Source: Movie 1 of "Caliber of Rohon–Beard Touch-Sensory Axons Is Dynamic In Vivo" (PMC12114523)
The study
The authors label single Rohon-Beard (RB) neurons in live, anaesthetised zebrafish embryos and measure the diameter (caliber) of their peripheral axons, which innervate the skin, at different places and times.

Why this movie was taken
It is part of the basic description of how the peripheral arbor develops, and served to find a consistent place for measuring caliber. Embryos carrying Isl1[ss]:Gal4, UAS:dsRed were injected with UAS:egfp-caax so that a single RB neuron in the tail carries membrane-bound EGFP. No other treatment is stated. Single panel, dark signal on white, presumably the EGFP-CAAX. Confocal, about 28°C, 5 min intervals according to the methods; the printed clock runs from 23.63 to 28.98 hours post-fertilisation (hpf). The objective is changed during filming (labels 10x and 40x), so magnification and the 5 µm scale bar change. In the final frames the authors add green and magenta pseudocolour to the proximal arbor, with arrows and times marking selected branch points; these colours are not extra markers.

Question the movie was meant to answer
How and when do the branches of the peripheral arbor form, including the most proximal branch point?

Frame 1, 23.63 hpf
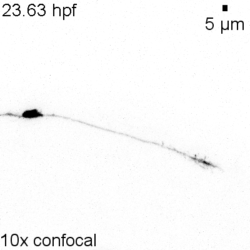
Rohon-Beard neurons are the embryo's early touch sensors. Their cell bodies lie in the dorsal spinal cord, their central axons run along the cord to pass touch signals to interneurons, and a peripheral axon leaves the cord and branches beneath and within the skin as free endings. Membrane-bound EGFP-CAAX outlines one such cell, so its whole surface can be followed as the arbor forms. New branches could arise in two ways: the growth cone splits at the tip, or actin-rich filopodia sprout from the shaft and are stabilised by microtubules. The movie should show which process makes each branch point, and when the most proximal one appears.

At 23.63 hpf the neuron is still in its outgrowth phase. A thin, nearly straight axon reaches roughly 180 µm from the soma and ends in an elongated growth cone bristling with filopodia, the form of a tip exploring its surroundings. Its course away from the soma suggests that it is the peripheral axon, while the process leaving the opposite side is probably central. The proximal shaft has no established branch. Short protrusions occur just behind the growth cone; these may be filopodia left in its wake and could be candidate branches, but most such protrusions normally retract.

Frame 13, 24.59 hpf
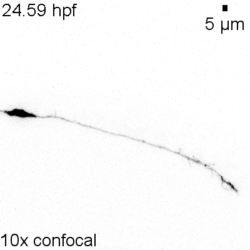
The Rohon-Beard axon is still extending mainly from its tip, and now turns more steeply away from its earlier course. The tip gains roughly 30 µm in this hour, unevenly: it advances little at first, then sends a thin leading process forward by 24.27 hpf, and the bulk of the growth cone fills that path by 24.59 hpf. This fits actin-driven exploration followed by microtubule entry and consolidation, though neither is labelled. The growth cone splays around 24.3-24.4 hpf but resolves into one dominant tip, so no lasting split has formed.

Behind it, the distal shaft keeps sprouting short filopodia. One stands at nearly the same place from 24.03 hpf, and by 24.51-24.59 a fresh cluster sprouts roughly 15 µm closer to the tip; either could seed an interstitial branch. Near the soma, a small protrusion flickers at one spot, seen from 24.11, faint or absent in some frames and standing again at 24.59, so it behaves as a transient filopodium and is a weak branch candidate.

The soma elongates and shifts away from the tip, possibly pulled by trunk and tail elongation or migrating; drift could contribute.

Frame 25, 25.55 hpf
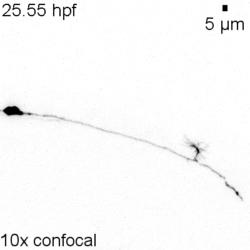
The Rohon-Beard axon now makes its first clear branch, and it does so interstitially. The site lies tens of micrometres behind the tip, within the fresh cluster of filopodia and roughly 15 µm closer to the tip than the filopodium that had persisted earlier, which disappears; persistence alone did not choose the site. Protrusions radiate from both sides by 24.75 hpf. One long filopodium forks by 24.83, thickens at its base by 24.91, splays through 25.23, then consolidates by 25.39 into a stout stem with its own fan-shaped growth cone, while its rivals on the opposite side largely disappear. That sequence suggests one actin-based protrusion was stabilised, probably by microtubule entry. In other Rohon-Beard neurons the first branching is generally a growth-cone bifurcation, with both modes used afterwards (PMC3121664), so this cell differs.

The main growth cone meanwhile slims and gains only about 10 µm net. It reached the field edge mid-interval, so possible extension and retraction there cannot be followed. Competition with the branch for material is only a guess.

The earlier proximal candidate retracted. Near the soma, a faint process appears alongside the axon at 25.23-25.31 hpf and persists; its origin is unresolved. The soma shortens from roughly 30 to 20 µm, leaving a thin neck, possibly as tension relaxes.

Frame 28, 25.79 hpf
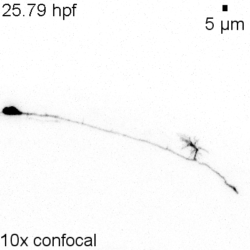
The Rohon-Beard neuron is now building up its new interstitial branch while the parent tip stalls. The branch stem straightens and slims behind its growth cone, as expected when a shaft consolidates, and the dense core of the cone moves outward and bends back toward the soma. Filopodia still radiate from the bend as well as the front, so this branch could fork again, but none has become a second stem.

The main tip makes no net advance: a thin leading process withdraws by 25.63 hpf, reappears at 25.71 and is gone again at 25.79, leaving a compact, blunt end. This is probing without consolidation. The cause is unknown; competition with the branch remains only a guess.

Short filopodia now dot the formerly smooth shaft, including one between soma and branch that grows slightly from 25.71 hpf. The faint process beside the proximal axon persists without visible growth. It could be a proximal branch, but each Rohon-Beard neuron also sends ascending and descending central axons from opposite ends of the soma (PMC3121664), so a central axon running alongside, or a neighbouring cell's process, would look the same.

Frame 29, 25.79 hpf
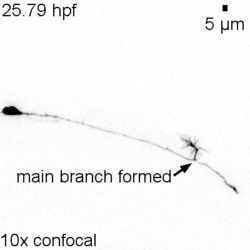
The Rohon-Beard neuron has not changed, because this is the same 25.79 hpf time point held still while the authors mark the interstitial branch as "main branch formed". Their arrow points to its base on the parent shaft, roughly 200 µm from the soma and well behind the stalled tip. This agrees with the earlier reading that the neuron built its first lasting fork by stabilising a side protrusion, not by splitting its growth cone. The stem had already consolidated by about 25.39 hpf, so the label marks a branch already in place.

The label does not say that this is the most proximal branch point. The shaft between it and the soma carries only short filopodia, none yet a stable branch, and the faint process beside the proximal axon is still unresolved. Later frames must show whether a branch forms closer to the soma.

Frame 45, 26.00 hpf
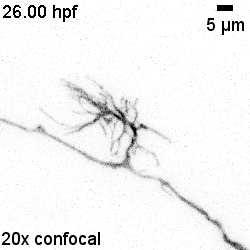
The Rohon-Beard neuron is keeping the main branch and letting its growth cone search several directions at once. Over these 13 minutes the stem stays about 10 µm long and meets the parent shaft at a webbed, triangular base, as expected of a consolidated junction. The front reaches perhaps 2-3 µm farther, close to measurement error, so this is exploration more than advance.

The finer optics show that the earlier "fan" contains discrete processes, so the apparent gain in complexity is partly resolution. Two stand out: a thick fork angled back toward the parent axon, and a process about 12 µm long from the bend with a swollen base. Both have faint counterparts at 25.79 hpf, so they have persisted and could become secondary branches if microtubules enter them; most thin neighbours will probably retract.

On the parent shaft, the bump 30 µm nearer the soma also persists without extending. The proximal shaft is out of view, so the most proximal branch cannot be judged here.

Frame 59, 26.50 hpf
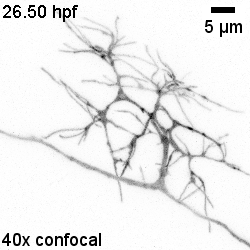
The Rohon-Beard neuron is turning one broad growth cone into an arbor, using both modes of branching within half an hour. The thick fork noted earlier and the front separate into two dense growth cones by 26.16 hpf. By 26.50 they are joined by a bare, webbed junction, a true tip split that the authors mark "bifurcation". Meanwhile the swollen-based process at the bend persists, lengthens from about 12 to at least 19 µm and forks: this is their first branch, at 26 hpf. A curled process rises from the dense hub beyond it by 26.16 and carries its own filopodial fan by 26.24, matching their second branch at 26.33.

The stem stays near 10 µm, so growth is occurring at the daughter tips, probably as microtubules invade selected protrusions. Fine processes overlap siblings and the parent shaft. Contact between sibling peripheral axons is known to cause repulsion (PMC9596160), but this projection cannot separate contact from crossing.

The parent axon goes the other way: its swollen distal segment, drawn out past the field edge at 26.00, rounds up by 26.40 into a bulb about 34 µm beyond the main branch with only a thin tail ahead of it. That could be the start of retraction. The soma-side bump has flattened, weakening it as a branch candidate.

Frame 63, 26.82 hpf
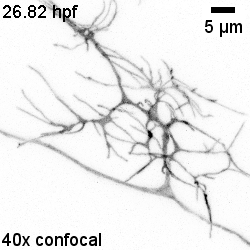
The Rohon-Beard neuron is now sorting its new growth cones, extending those that point outward and withdrawing a process that points back into its own arbor. The upper daughter of the bifurcation leads: its shaft lengthens from about 9 to 16 µm in 19 minutes, while the short segments behind it barely change, supporting growth at the tips. The other daughter gives up a long process and a web facing the parent axon. Its filopodia bundle in the direction of the soma by 26.74 hpf, and by 26.82 a thicker stem fills that path, probably as microtubules enter.

Meanwhile the stout process inside the arbor shrinks from about 14 µm to a dense bulb, as membrane gathers during retraction. Sibling repulsion could cause this, but processes from the first branch cross the stem and persist, so overlap alone is not decisive; they may lie at different depths. The first branch keeps a webbed node, whereas the second branch's fan stays put. The visible parent shaft on the soma side remains smooth, without a new branch.

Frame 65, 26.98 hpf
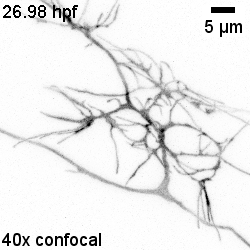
The Rohon-Beard neuron is pruning and tightening its young arbor more than enlarging it. The upper bifurcation daughter still leads: its shaft gains about 2 µm while its growth cone heads out of view. Its sibling contracts, piling membrane into a dense clump at 26.90 hpf, then spreading filopodia again by 26.98 without net advance. Reading its thicker stem at 26.82 as microtubule-backed consolidation was therefore premature.

The retracting bulb inside the arbor shrinks stepwise to a speck, probably as its membrane is resorbed. Webs also narrow: the second branch's hub becomes more shaft-like, and the triangular web within the first branch briefly condenses, then gives way to slender arms. The first branch's process near the parent axon splays into several filopodia that overlap and extend past it, so any contact has not caused lasting withdrawal.

The soma-side parent shaft swells slightly at 26.90, then bears a protrusion about 3 µm long, some 18 µm from the main branch. This is a new interstitial candidate, not yet a branch.

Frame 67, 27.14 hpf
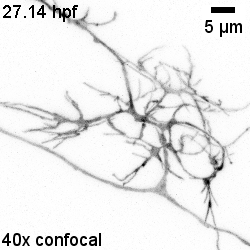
The Rohon-Beard neuron is reinforcing a few branches while withdrawing side processes. The lower bifurcation daughter recovers: its dense clump opens into long outward filopodia by 27.06 hpf, then its shaft gains about 2 µm and a webbed front spreads ahead of it, so its earlier contraction was a pause. The upper daughter straightens and sheds filopodia; its front is out of view. A process about 10 µm long, hanging from the lower daughter's base, is gone by 27.06, too fast for a consolidated branch.

The first branch drops most of its crosslinks. Membrane gathers at its outer bend, and its loose filopodia merge into a short, swollen stem that forks near the parent axon, probably as actin bundles draw together. A long, thin process, apparently from the second branch, now overlaps that bend, again without obvious withdrawal, though depth is unknown.

The parent shaft's 3 µm protrusion has retracted by 27.06, so the main branch remains the most proximal one visible here; the soma end is outside the field.

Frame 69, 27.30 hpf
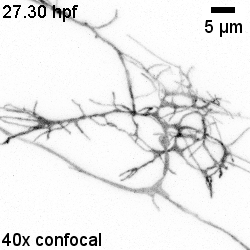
The Rohon-Beard neuron now pushes hardest through the lower bifurcation daughter, and the movie shows how new shaft is made. Its dense growth cone moves from about 11 to 19 µm beyond the bifurcation, nearly all by 27.22 hpf, when two arms enclose a gap behind the front. By 27.30 a single slender shaft bearing short filopodia lies there, so the membrane has drawn together behind the advance, probably as microtubules bundle. One leading process now overlaps the parent axon.

The first branch does the opposite. Its filopodia that extended past the parent shorten through 27.22 and pull back short of it, weakening the earlier impression that contact causes no lasting withdrawal, though normal turnover could also explain this. Fine crosslinks reform inside its loop, so their loss was not lasting.

A protrusion about 3-4 µm long appears at the main branch's base by 27.22 and persists, making it a candidate but not yet a branch. The main stem also carries a persistent local swelling, perhaps transported membrane or an overlapping process.

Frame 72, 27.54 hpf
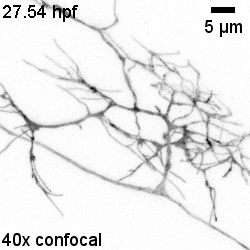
The Rohon-Beard neuron is subdividing its lower bifurcation daughter by both branching modes. Its growth cone advances only about 2-3 µm, then splits: by 27.54 hpf one arm continues away from the bifurcation while the other turns sharply and crosses the parent axon. The crossing arm reaches roughly 14 µm by 27.46 and 20 µm by 27.54, probably too fast for full microtubule consolidation. It does not retreat at the crossing, but depth remains unknown.

Behind this tip, about 5 µm from the bifurcation, slender filopodia seen at 27.30 give way to a thicker side process with a dense node and its own filopodial fan. This is a strong interstitial branch candidate, perhaps stabilised by microtubules.

The long process apparently from the second branch, lying across the first branch's loop, gathers membrane into a thick bar by 27.38-27.46, then thins to a strand with a small dense end, so it is transient despite its bulk. One first-branch process regrows to overlap the parent axon. The protrusion at the main branch's base is gone by 27.46, and the stem swelling shrinks to a speck, so neither became a branch.

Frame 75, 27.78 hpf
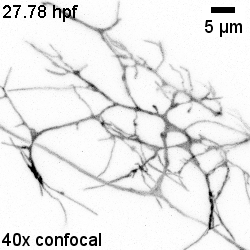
The Rohon-Beard neuron is turning its crowded filopodial mesh into fewer, sturdier shafts. In the first branch, the hub's web opens into a wider loop. Much of the mesh beyond it clears, and a continuous shaft now runs from the hub to the parent axon, its dense distal stretch thickening from 27.62 hpf. Filopodial bundling followed by microtubule entry would explain this, though neither is labelled. What clears also exposes one arched strand, traceable from 27.70, rooted on the first branch a few micrometres from the main stem; it could become a branch of its own. The process on the other side of the main stem clumps at 27.70, then extends past the parent axon by 27.78.

The lower daughter's crossing arm gains little net reach after probing farther at 27.70, but gathers a dense core about 6 µm beyond the crossing. This could be membrane delivery, or contraction before retraction. Its side branch persists, its node moving several micrometres outward, which strengthens it as an interstitial branch.

Several processes now overlap the parent axon without withdrawing, so overlap alone does not trigger retraction; actual contact remains unproven.

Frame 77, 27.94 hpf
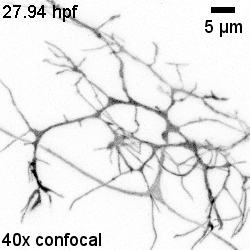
The Rohon-Beard neuron is rebuilding growth cones along shafts it has already laid down. The lower daughter's crossing arm resolves the earlier doubt: its core compacts at 27.86 hpf as the longest filopodia shorten, then stretches along the arm by 27.94 and pushes a looped web a few micrometres farther. The contraction was a pause, not retraction.

Between this daughter's base and the neighbouring process, a bundle of fine strands spreads into a small webbed fan with radiating filopodia, probably by branched-actin assembly. Its thin process reaching the parent axon withdraws, so it is only a candidate branch.

The process on the other side of the main stem now forks. One arm extends farther past the parent axon; another, thickened at 27.86, becomes slender and reaches about 11 µm beyond it, too fast to assume consolidation. The first branch's dense distal stretch meanwhile opens into separate arms, so it was not yet a stable shaft. The visible parent axon gains no new branch.

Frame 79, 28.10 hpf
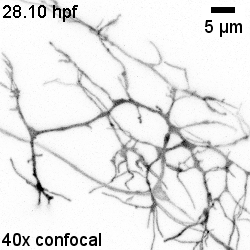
The Rohon-Beard neuron is replacing broad growth-cone webs with narrower processes and shifting growth between siblings. The lower daughter's crossing arm loses its looped web: membrane clumps at 28.02 hpf, and by 28.10 a dense core remains with thin filopodia, one about 7 µm long pointing back toward the parent axon. Its thin front pulls back roughly 4 µm, but the dense material still reaches about 14 µm from the fork, so the arm gives up exploratory membrane while keeping its shaft. Its tips fade into haze, so they may also be leaving the imaged depth. The daughter's other arm, previously a thin process, becomes a thicker shaft with a filopodia-bearing node about 9 µm from their fork, probably as microtubules and membrane enter.

The process on the other side of the main stem also switches direction. Its long side arm is lost after 28.02, while the slender arm crossing the parent thickens and builds a node with several filopodia just beyond it, strengthening the case for consolidation. The small web nearby breaks into kinked strands, perhaps as tension drops. The visible parent axon gains no clear new branch.

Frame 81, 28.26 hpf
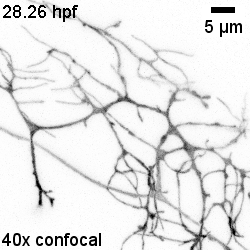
The Rohon-Beard neuron is drawing compact growth cones forward and leaving narrower shafts behind them. In the first branch, the dense mass advances roughly 5 µm to the parent axon and spreads into a star of filopodia there. The shaft behind it becomes continuous and slender, so the distal stretch that had opened into separate arms is now consolidating, probably with microtubule entry.

The lower daughter's crossing arm sheds its long backward filopodium by 28.18 hpf, and its dense core and tip move forward about 2 µm. Its sibling arm sends a filopodium that comes within about 1 µm of the interstitial side branch at 28.18; by 28.26 several filopodia from each side face one another and stop short, leaving gaps of a micrometre or more. That looks like mutual avoidance, which contacting peripheral axons are known to show (PMC9596160), but contact is not established here.

The kinked strands nearby straighten into a loop from 28.18, consistent with renewed tension, while the process beyond the main stem thickens where it overlaps the parent and its node moves outward. The visible soma-side parent shaft gains no branch.

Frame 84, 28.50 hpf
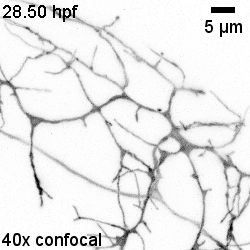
The Rohon-Beard neuron keeps drawing parallel strands into single shafts while its outer growth cones advance. The process beyond the main stem had several strands over the parent axon; by 28.34 hpf most have given way to one shaft. Its dense growth cone moves about 4-6 µm farther out by 28.50 and sends a forked process about 10 µm ahead. Zippering and retraction could both contribute, with microtubules perhaps then backing the shaft.

The first branch loses a thin inner process by 28.42 and keeps a clean shaft as its growth cone moves past the parent axon toward the field edge. The lower daughter's interstitial branch likewise sheds its comb of filopodia and its node moves several micrometres outward, strengthening it as a lasting branch. A process from the sibling arm now overlaps its neighbours' filopodia, closing the earlier gap in projection, though contact remains unproven.

The crossing arm slims without net advance. The main stem's upper hub opens a small gap, so this junction is still remodelling; the visible soma-side parent axon gains no branch.

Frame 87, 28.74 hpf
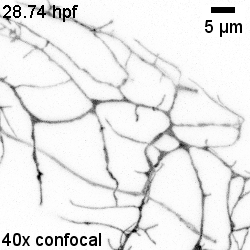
The Rohon-Beard neuron is resolving its filopodial mesh into two straighter processes on opposite sides of the lower daughter. On the side facing the parent axon, the candidate process sheds most crosslinks by 28.58 hpf, is tied to the neighbouring shaft by one thin strand at 28.66, then straightens across the parent by 28.74 as that strand disappears. Loss of a tether under tension would explain this, with microtubules perhaps backing the thicker stretch. On the far side, the interstitial branch's growth-cone node moves outward by roughly 10 µm, trailing a continuous shaft. A process from the sibling arm now spans the gap to that shaft, though contact remains unproven.

The arched strand seen earlier now leaves the main stem itself, between the first and second branches, having been rooted on the first branch at 27.70; its foot appears to have shifted along the membrane onto the stem.

The crossing arm loses its forked tip and its dense core slips back a few micrometres, so it is pausing. The main branch's webbed base narrows. The parent axon's end comes into view at 28.66 as a small swelling about 17 µm beyond the main branch. At 26.40 that segment still ran more than 40 µm, so the original leading axon has retracted a long way; focus alone is unlikely to explain it. No soma-side branch appears.

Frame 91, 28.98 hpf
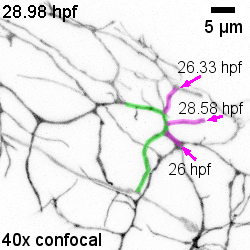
The Rohon-Beard neuron now shows how its proximal arbor is ordered: the authors' tracing dates the side branch nearest the parent axon to 26 hpf, the farthest to 26.33, and one between them to 28.58. That middle branch is not a fresh sprout at 28.58. The same strand can be followed from 27.70 hpf, when it was rooted on the first branch a few micrometres from the stem, so the date seems to mark when it stood on the stem as a branch of its own. Shifting of its foot, or remodelling of the web between stem and first branch, would explain this; tip splitting would not. It now loses contact in projection with the first branch's loop and shortens from about 14 to 8 µm, so its permanence is unproven.

The candidate process that had straightened across the parent withdraws by 28.90 hpf to end near the crossing, so microtubule backing was suggested too soon. The parent's distal segment shortens from about 17 to 14 µm and swells into a blunt bulb, as expected of a retracting axon. Meanwhile, the lower daughter's crossing arm spreads its dense core into a smoother shaft, and overlapping strands clear from the main stem. Whether anything branches nearer the soma remains out of view.

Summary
The Rohon-Beard neuron builds a touch-sensory arbor by extending one axon, then stabilising a few of its many exploratory filopodia. From 23.63 to 24.59 hpf, the growth cone led a nearly unbranched peripheral axon away from the soma. From 24.75 hpf, a protrusion tens of micrometres behind the tip grew into a stem with its own growth cone, established by about 25.39 and marked by the authors at 25.79. The parent tip stalled meanwhile, rounded into a bulb by 26.40, and by 28.98 had retracted most of the way back to the main branch. The new growth cone elaborated by two routes: its front split between 26.16 and 26.50, while side branches dated 26 and 26.33 hpf arose behind it. Until 28.98, daughters advanced, paused and retracted in turn; webs and parallel strands became slender shafts, and many processes were lost. Actin-driven protrusion followed by microtubule entry would explain this sequence, but only membrane was labelled.

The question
The movie answers partly. Branches form both interstitially and by growth-cone splitting. The main branch point formed interstitially (24.75-25.39 hpf, marked at 25.79), from a fresh filopodial cluster about 15 µm closer to the tip than the filopodium that had persisted longest, and remained the most proximal lasting one seen on the parent axon. In other Rohon-Beard neurons the first branching is generally a bifurcation (PMC3121664), so one cell should not be generalised. Along the traced main branch, the side branch nearest the parent is dated 26 hpf and the farthest 26.33 (visible at 26.00 and 26.24). The one between them is dated 28.58, but its strand is traceable from 27.70, rooted first on the 26 hpf branch and then on the stem; position therefore does not simply follow age, and a branch point can shift after its process has formed. The soma end leaves view after 25.79, so a later, more proximal branch cannot be excluded, and a faint process beside the proximal axon, perhaps a central axon, stays unresolved. Permanence of the youngest branch is unproven.

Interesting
1. The original leading axon reached about 50 µm beyond the main branch at 25.79, at least 41 µm at 26.40, about 17 µm at 28.66 and about 14 µm, with a terminal bulb, at 28.98. The side branch seems to be replacing it. The retraction is well supported, although its middle part happened out of view; competition as its cause is a guess. Wide-field volumetric imaging and laser removal of either tip would test whether one releases the other.

2. Sibling processes repeatedly overlapped each other and the parent axon, some persisting and others withdrawing, yet at 28.26 facing filopodia stopped short of each other. Peripheral axons normally turn or retract on contact, even with branches of the same neuron (PMC9596160), so the persistent overlaps may be crossings at different depths. Overlap is certain; contact is not. High-resolution stacks with a skin membrane marker would separate crossing from touching.

3. Webs opened into loops, and parallel strands merged into single shafts (27.22-27.30, 28.26-28.34). Zippering under tension, known between axons in culture (PMC5478281), may help make shafts. I am moderately sure of the merging, less of the mechanism, since one strand may simply retract. Imaging F-actin and microtubules, and cutting single strands to look for recoil, would test it.

